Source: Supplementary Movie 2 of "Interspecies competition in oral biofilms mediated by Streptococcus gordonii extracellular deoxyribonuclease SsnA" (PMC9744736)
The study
The authors study SsnA, a cell wall-associated DNA-degrading enzyme of the oral bacterium S. gordonii, and test how purified SsnA, sugars and pH bear on oral biofilms and their extracellular DNA (eDNA).

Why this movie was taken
It is the sucrose condition of the SsnA test. Mixed-species biofilm seeded from human saliva grows in a BioFlux dual-inlet microfluidic channel at 37 °C, under flow of cell-free saliva with sucrose (0.3% in the text and figure legend, 2% in the methods). One inlet also carries SsnA. Left panel: phase contrast; right panel: the same field, Yoyo-1 stain for eDNA (green). A dashed line divides the channel; the labels put SsnA in the upper half and Control in the lower (the figure legend says SsnA fed the bottom half). The red arrow is not explained; it probably marks flow. Images every 10 min; printed clock, apparently h:min, 00:00 to 17:10 in the last usable frame. Scale bar 50 µm.

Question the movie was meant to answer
In saliva with sucrose, how do biofilm and eDNA signal change over time in the halves with and without SsnA?

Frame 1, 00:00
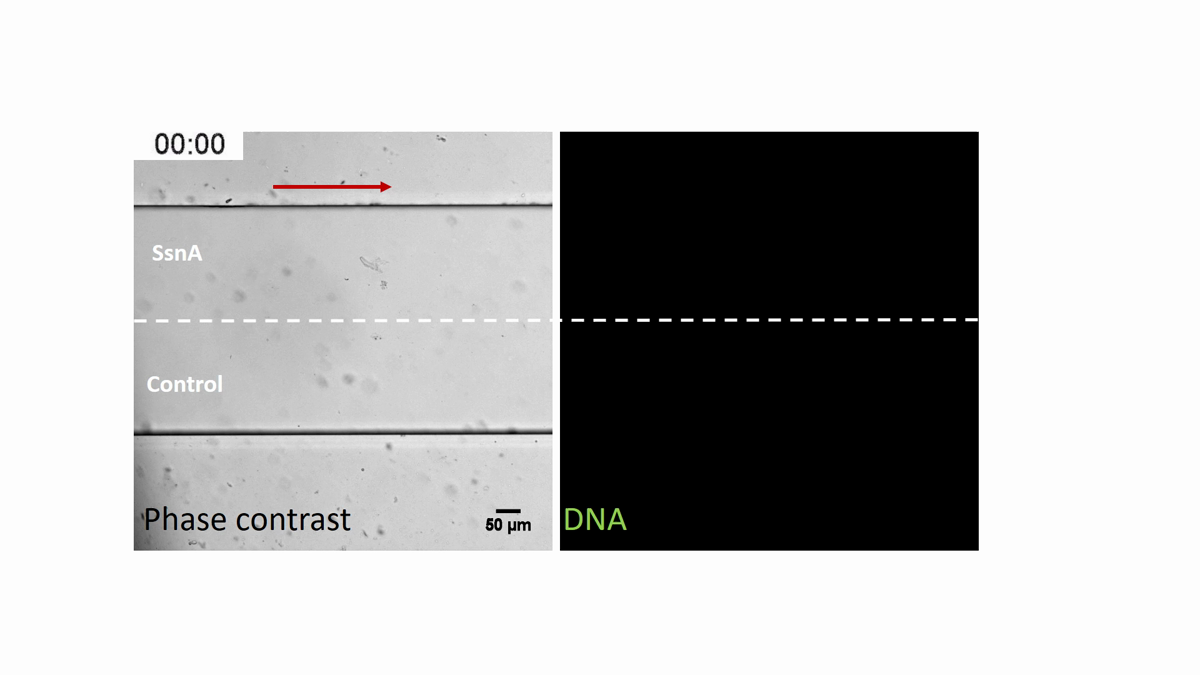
Salivary bacteria are about to build a mixed-species biofilm on the channel surface, fed by flowing cell-free saliva with sucrose. In oral biofilms generally, pioneer streptococci attach first, divide into microcolonies and recruit partners. Streptococcal glucosyltransferases and fructosyltransferases turn sucrose into sticky glucans and fructans, while lysis and active release supply eDNA that helps bind cells together. Fermentation of the same sugar yields acid, which could weaken a DNase such as SsnA, so sucrose may both supply a second matrix polymer and blunt the enzyme.

The experiment feeds SsnA along one half of a shared channel, the upper half by the movie's labels, although the legend says the lower. Laminar streams mix mainly by diffusion, so the midline is a soft boundary for enzyme, and cells shed from one side might still settle on the other.

At the start, neither half holds a recognisable biofilm, but a few possible founders are already attached. A faint filament about 10 µm long lies just on the SsnA side of the midline, short threads and small dark particles sit in the control half, and a granular clump about 20 µm across in the SsnA half lies beside a pale folded fragment, perhaps a shed host cell. The blurred spots resemble those outside the walls and are probably debris. Yoyo-1 reports no detectable eDNA on either side, giving both halves a matching baseline.

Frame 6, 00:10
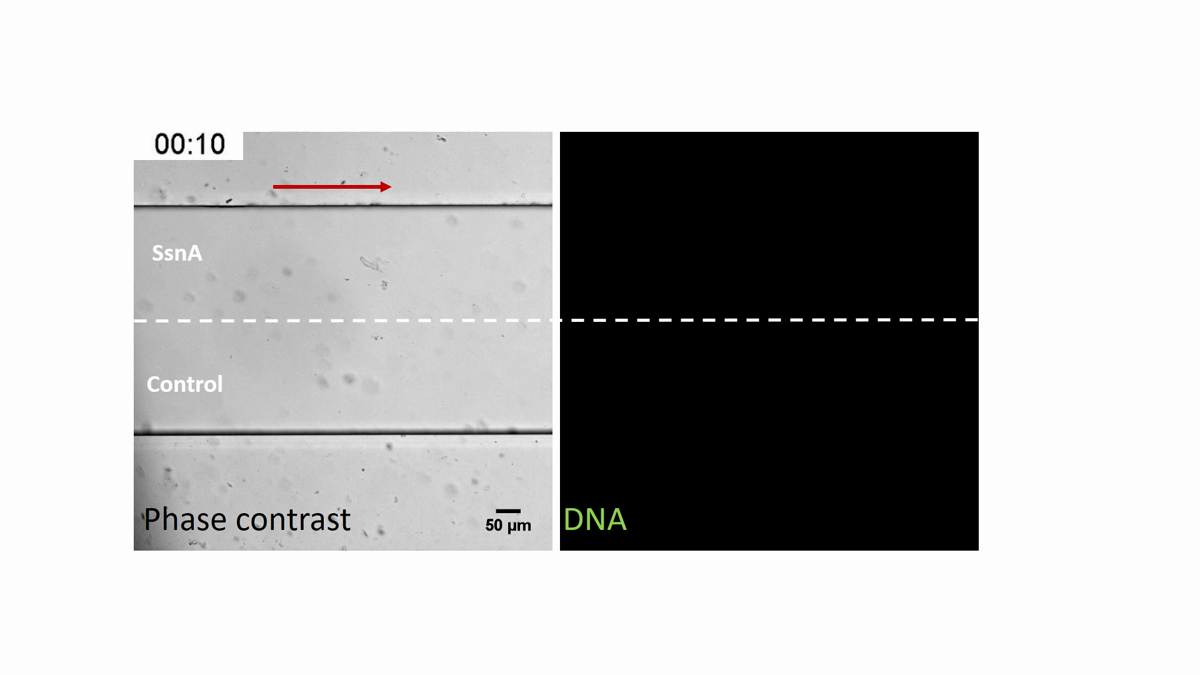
The founders are holding on, but no microcolony has formed in either half after ten minutes, and Yoyo-1 still reports no detectable eDNA. That fits the biology, because ten minutes is shorter than one division of most oral streptococci even in rich medium, and sucrose-derived glucan would need more time and more cells to build up a visible matrix. The short filament just on the SsnA side of the midline looks slightly longer, as a chain of dividing streptococci would, but the change is too close to the limit of resolution to count as growth on its own.

The SsnA-side clump, the control-side particles and the blurred spots all keep their places against the flow, so they are attached or embedded rather than drifting. With no detectable eDNA yet, the two halves cannot reveal whether SsnA is active.

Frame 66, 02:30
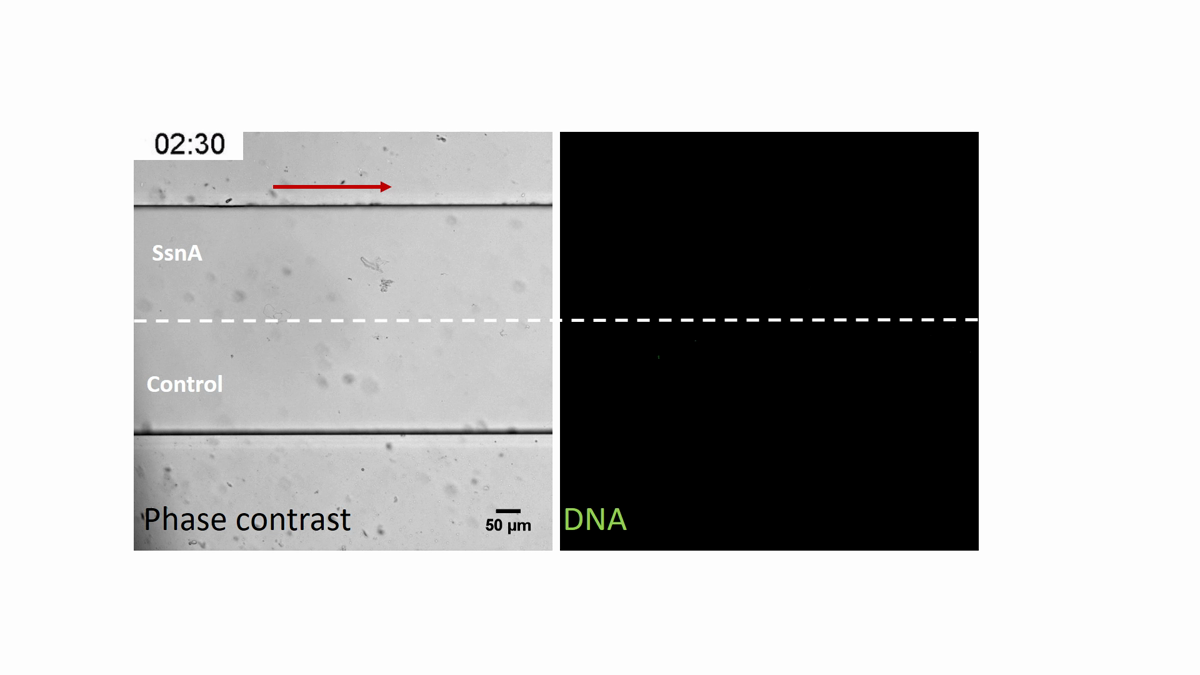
A founder chain is growing exponentially into the first microcolony. The filament just on the SsnA side of the midline lengthens from about 10 µm to about 80 µm by 01:40, doubling roughly every 28 minutes, then buckles into loops about 65 µm wide by 02:30. Growth all along a thread anchored in place fits a streptococcus whose daughters stay joined after division, and it shows that neither SsnA nor attachment under flow is holding this founder back. Two smaller threads in the control half, far downstream, also lengthen and kink, so both halves hold growing chains.

DNA signal starts elsewhere. A small dark particle in the control half, attached since the start, changes shape and becomes faintly Yoyo-1-positive from about 01:10, with a fainter point nearby by 02:00. Because Yoyo-1 is largely excluded by intact membranes, this DNA is probably outside cells or in damaged ones. The SsnA-side clump grows by more than half with almost no stain, and the looping chain is unstained. SsnA could be removing DNA there, but two control-side points are too few to separate enzyme action from chance.

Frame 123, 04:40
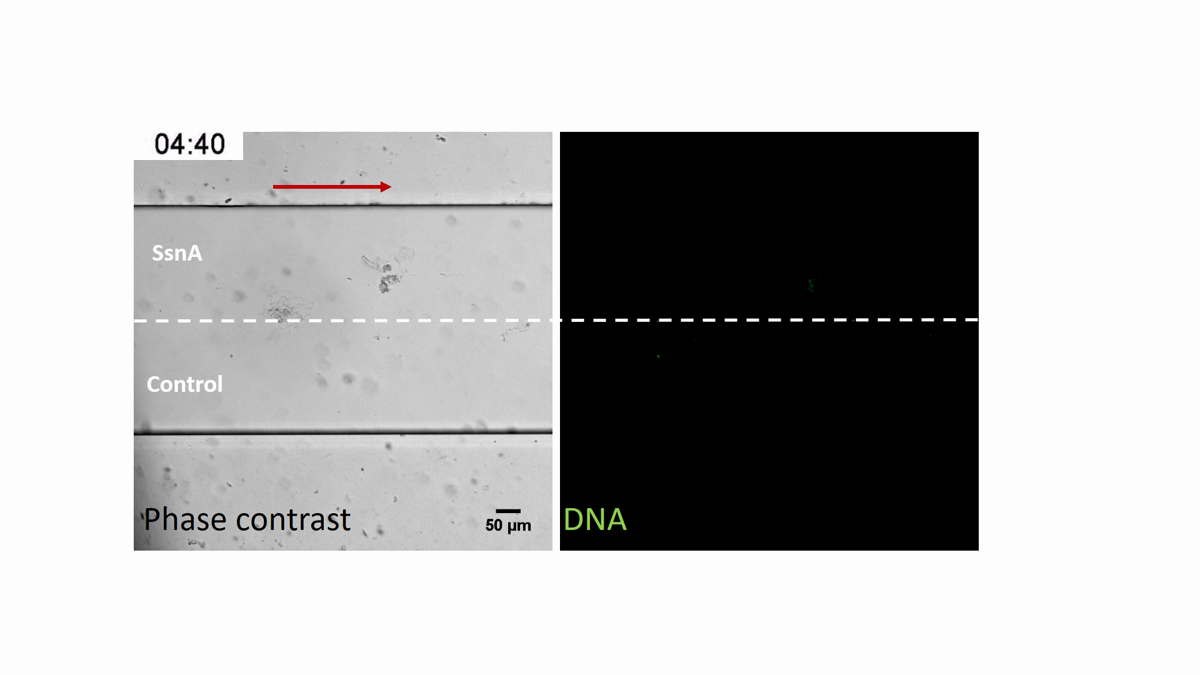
The midline chain has become a true microcolony. Its loops keep lengthening and fold back on themselves into a dense core about 80 µm wide, with loose chains reaching to about 115 µm and a few loops already crossing into the control half. Filling-in at one spot fits division rather than capture, though the core now doubles in area only about every 45 minutes. A thread in the control half, downstream, also lengthens and bends. Sucrose-derived glucan probably helps hold the chains together, though no label shows it.

The older SsnA-side site grows in two ways. Its clump doubles in area, while by 03:00 a dark aggregate has lodged beside it against the pale fragment, and a pale, folded body arrives near 03:20 and rounds out by 04:20, resembling a shed host cell. Yoyo-1 marks the clump from about 03:20, while the midline colony stays essentially unstained despite its growth. Biomass and detectable DNA are therefore not rising together. SsnA exposure has not kept this clump DNA-free: the stain may mark DNA inside damaged cells, beyond the enzyme's reach, or local acid may be slowing SsnA. The control half keeps one clear point and a few very faint ones, too little for comparison.

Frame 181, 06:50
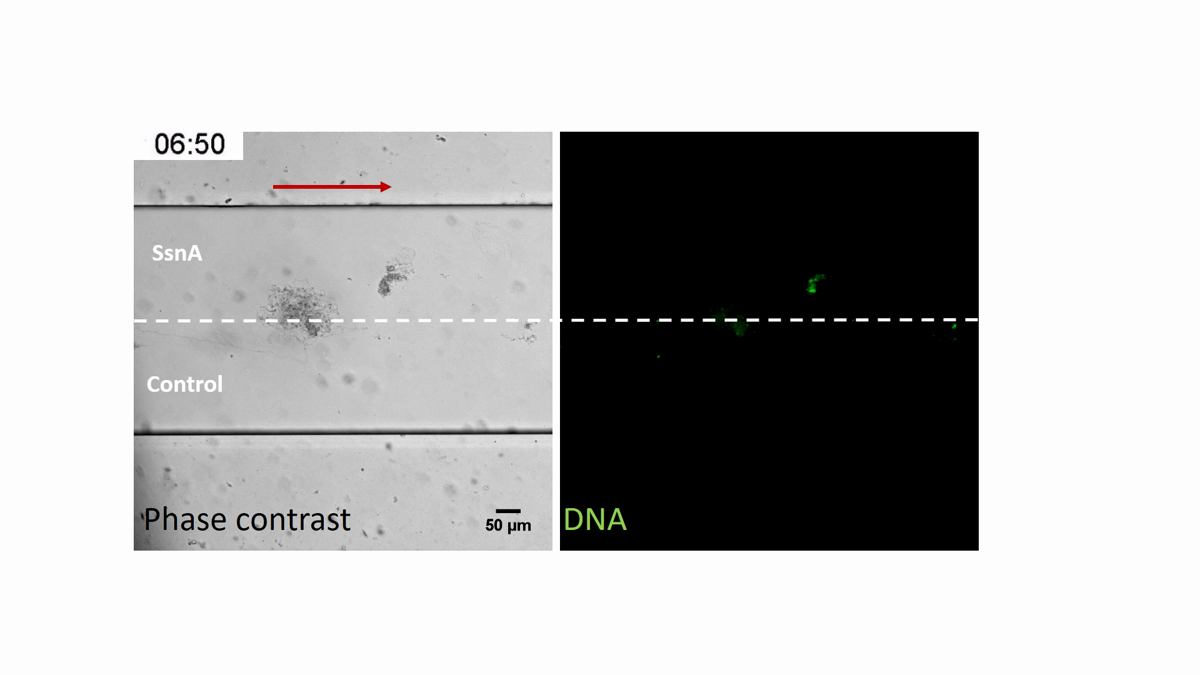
The midline microcolony is in rapid growth: its dense part expands roughly fourfold in area, from about 80 to 130 µm wide, as branching chains fill in and spread outward, and from about 06:00 its dense base extends across the midline into the control half. Its Yoyo-1 signal follows late, appearing near 05:40–05:50 at that base and still dim at 06:50. A lag like this suggests that DNA accumulates once cells are crowded, with sucrose-derived glucan perhaps holding the chains together before then. S. gordonii can release eDNA through hydrogen peroxide without obvious lysis [PMC3634736], so the signal need not mean many dead cells.

The older SsnA-side clump does the reverse: it grows only about a third in area, yet its Yoyo-1 signal rises about tenfold. Between 06:40 and 06:50 the pale fragment beside it swings downstream and folds against it, probably pushed by the flow, while the bacterial clump itself stays in place. DNA is therefore accumulating despite SsnA, through acid inhibition, shielding or membrane-damaged cells.

The control-side chains downstream also thicken and gain Yoyo-1 points. A blurred smear deepens upstream in the control half, and by 06:50 a long thread streams along the flow past it. With so few colonies, one straddling the boundary, the movie shows no clear SsnA effect yet.

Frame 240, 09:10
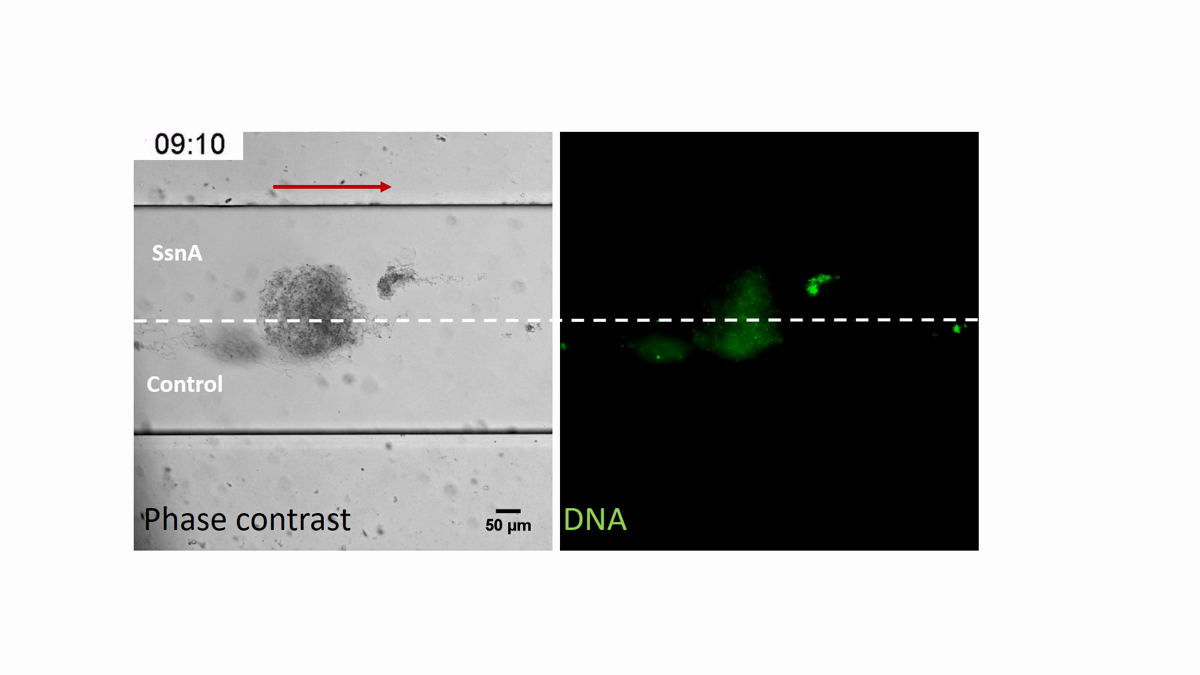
The midline colony has become a dense, rounded biofilm about 200 µm across, roughly tripling its dense area and expanding into both halves, so SsnA exposure is not stopping its growth. Area now doubles only about every 80 minutes, as expected once growth depends on an outer rim and crowded cells compete for nutrients. Filling-in at a fixed site still favours division, with sucrose-derived glucan probably binding the chains.

Its DNA is now spreading from the densest spots through much of the mass, but unevenly: Yoyo-1 covers nearly the full width of the control-side base, while in the SsnA half it marks mainly the darker, downstream part. Where the two sides look equally dense, the control side stains roughly twice as strongly. SsnA may be slowing DNA build-up on its side, but out-of-focus biomass over the control base or more lysis there could give the same pattern.

In the control half just upstream, the blurred smear thickens into a second mass and becomes faintly Yoyo-1-positive from about 07:00–07:20. Its blur suggests that it lies out of the focal plane. The older SsnA-side clump brightens further, enlarges by about three-quarters and trails chains downstream, while the downstream control cluster loses most of its threads, probably to shear, yet keeps a bright DNA spot.

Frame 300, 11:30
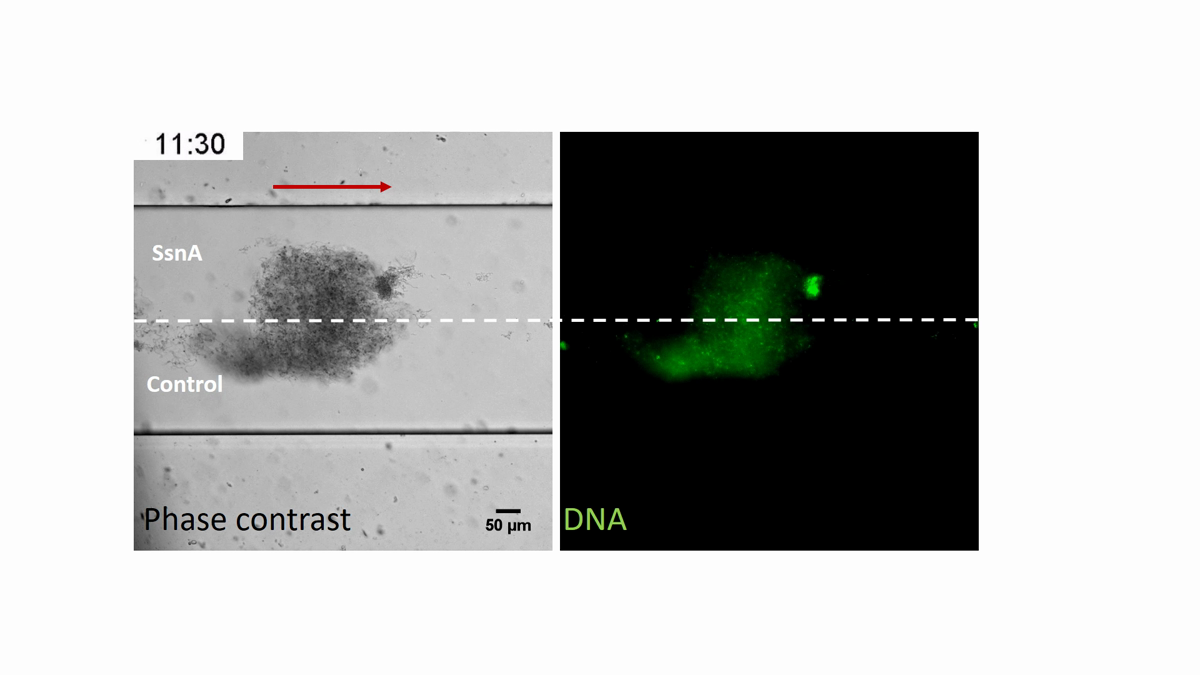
The midline colony keeps growing and joins the upstream control-side mass between about 09:50 and 10:20, forming one biofilm across the midline. The original colony is now about 300 µm wide and still advancing on both sides, so SsnA exposure is not visibly stopping biomass growth.

Yoyo-1 signal brightens and spreads through most of the SsnA-side biofilm, including areas upstream that were dim at 09:10. The twofold excess of stain on the control side narrows to about one and a half at similar density, so if SsnA was holding DNA back, its effect is fading; acid building up in a thicker colony could do that. The still-dim SsnA-side rim may simply be young growth, where DNA lags behind cells. The control side is brightest near the junction, which could reflect less digestion or just thicker biomass there.

Flow meanwhile probably strips poorly anchored material: the downstream control cluster and its DNA spot vanish between 09:40 and 09:50. The older SsnA-side clump stretches into two DNA-positive pieces by 10:20, then loses the downstream one by 10:40. Its compact remnant stays bright as the main colony reaches it. DNA-rich clumps thus detach in both halves, so stainable DNA alone does not guarantee attachment.

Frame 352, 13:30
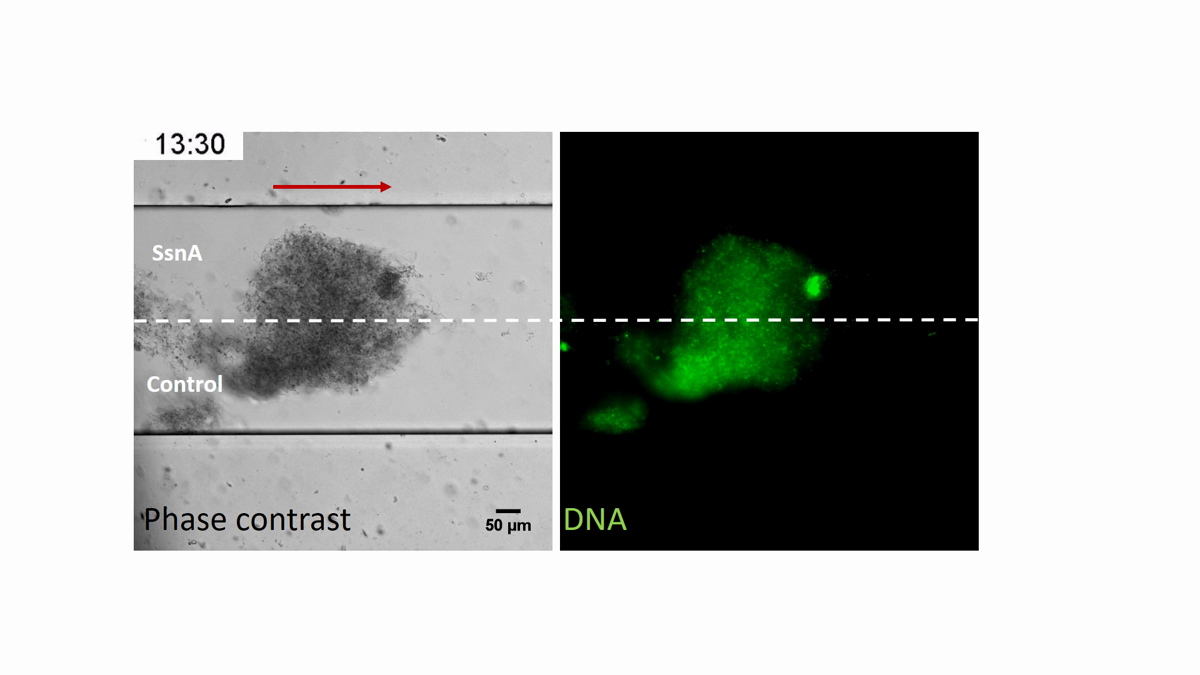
The mature biofilm keeps growing while its DNA signal rises on both sides of the midline. The main colony spreads about 40 µm farther toward each wall, so growth is equally fast with and without SsnA. Yoyo-1 brightens gradually through the mass, including much of the SsnA-side rim that was dim at 11:30, which supports my reading that DNA lags behind new growth, and at similar density the control side now stains only 10–20% more strongly. The enzyme is evidently not preventing DNA build-up; acid from sucrose fermentation or a glucan-rich matrix could limit it, but neither is measured here. The control side remains brightest at its thick, blurred junction.

Growth is no longer the only source of biomass. A DNA-positive mass reaches the upstream edge of the control half near 12:50 and enlarges by 13:10; by 13:30 that edge is clear and a similar clump sits roughly 100 µm downstream, near the wall. It probably slid or detached and lodged again. Loose chains also gather upstream around the midline with little stain, perhaps as young growth or captured cells.

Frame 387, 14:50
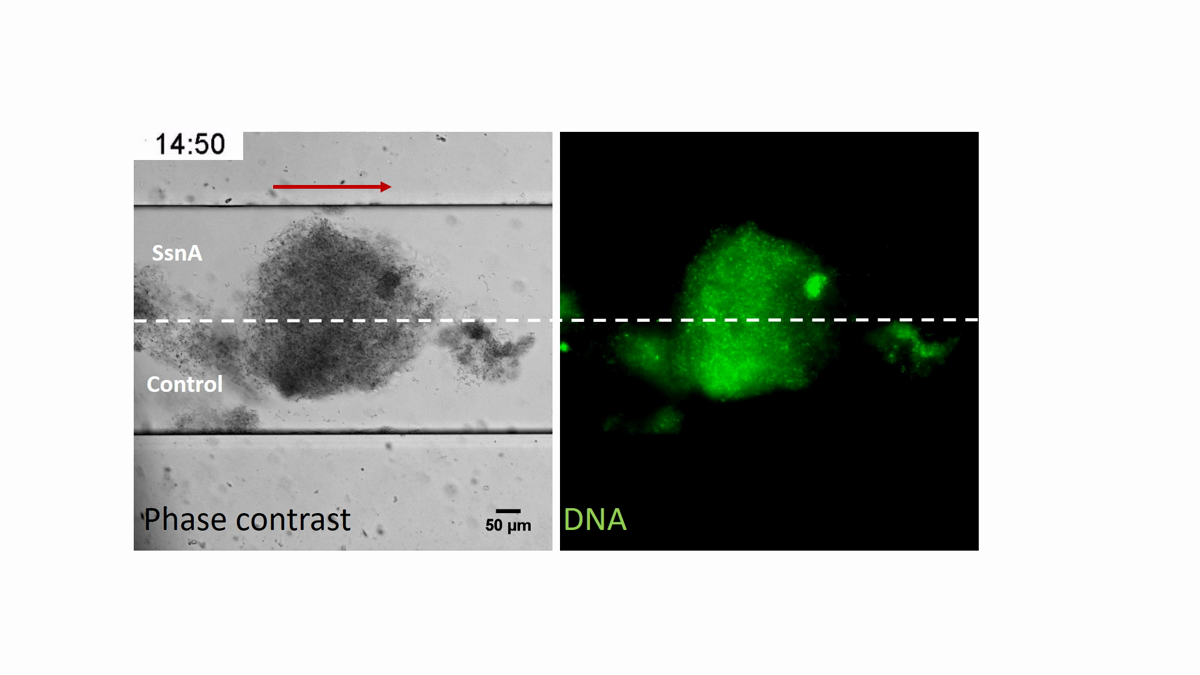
The biofilm is yielding to flow in its control half, slowly at first and then abruptly. From 13:30 to 14:20, the thick, blurred mass at the upstream junction creeps downstream and bends toward the control-side wall as a DNA-positive lobe. By 14:30 the lobe is gone, and a ragged, Yoyo-1-positive clump has lodged just downstream of the main colony, probably the same material; by 14:50 it has spread and shifted toward the midline. Biofilms are generally viscoelastic, so creep followed by failure would fit a glucan- and eDNA-bound matrix under shear. Because this happens in the control half, such detachment need not involve SsnA.

The colony's control-side base stays brightest after losing the lobe, so that raised mass was not the only source of the strong signal I noted there. The wall clump dwindles, while the upstream midline mass gains stain. On the SsnA side, biomass and DNA persist with slight further spread, so the enzyme is still not visibly clearing either.

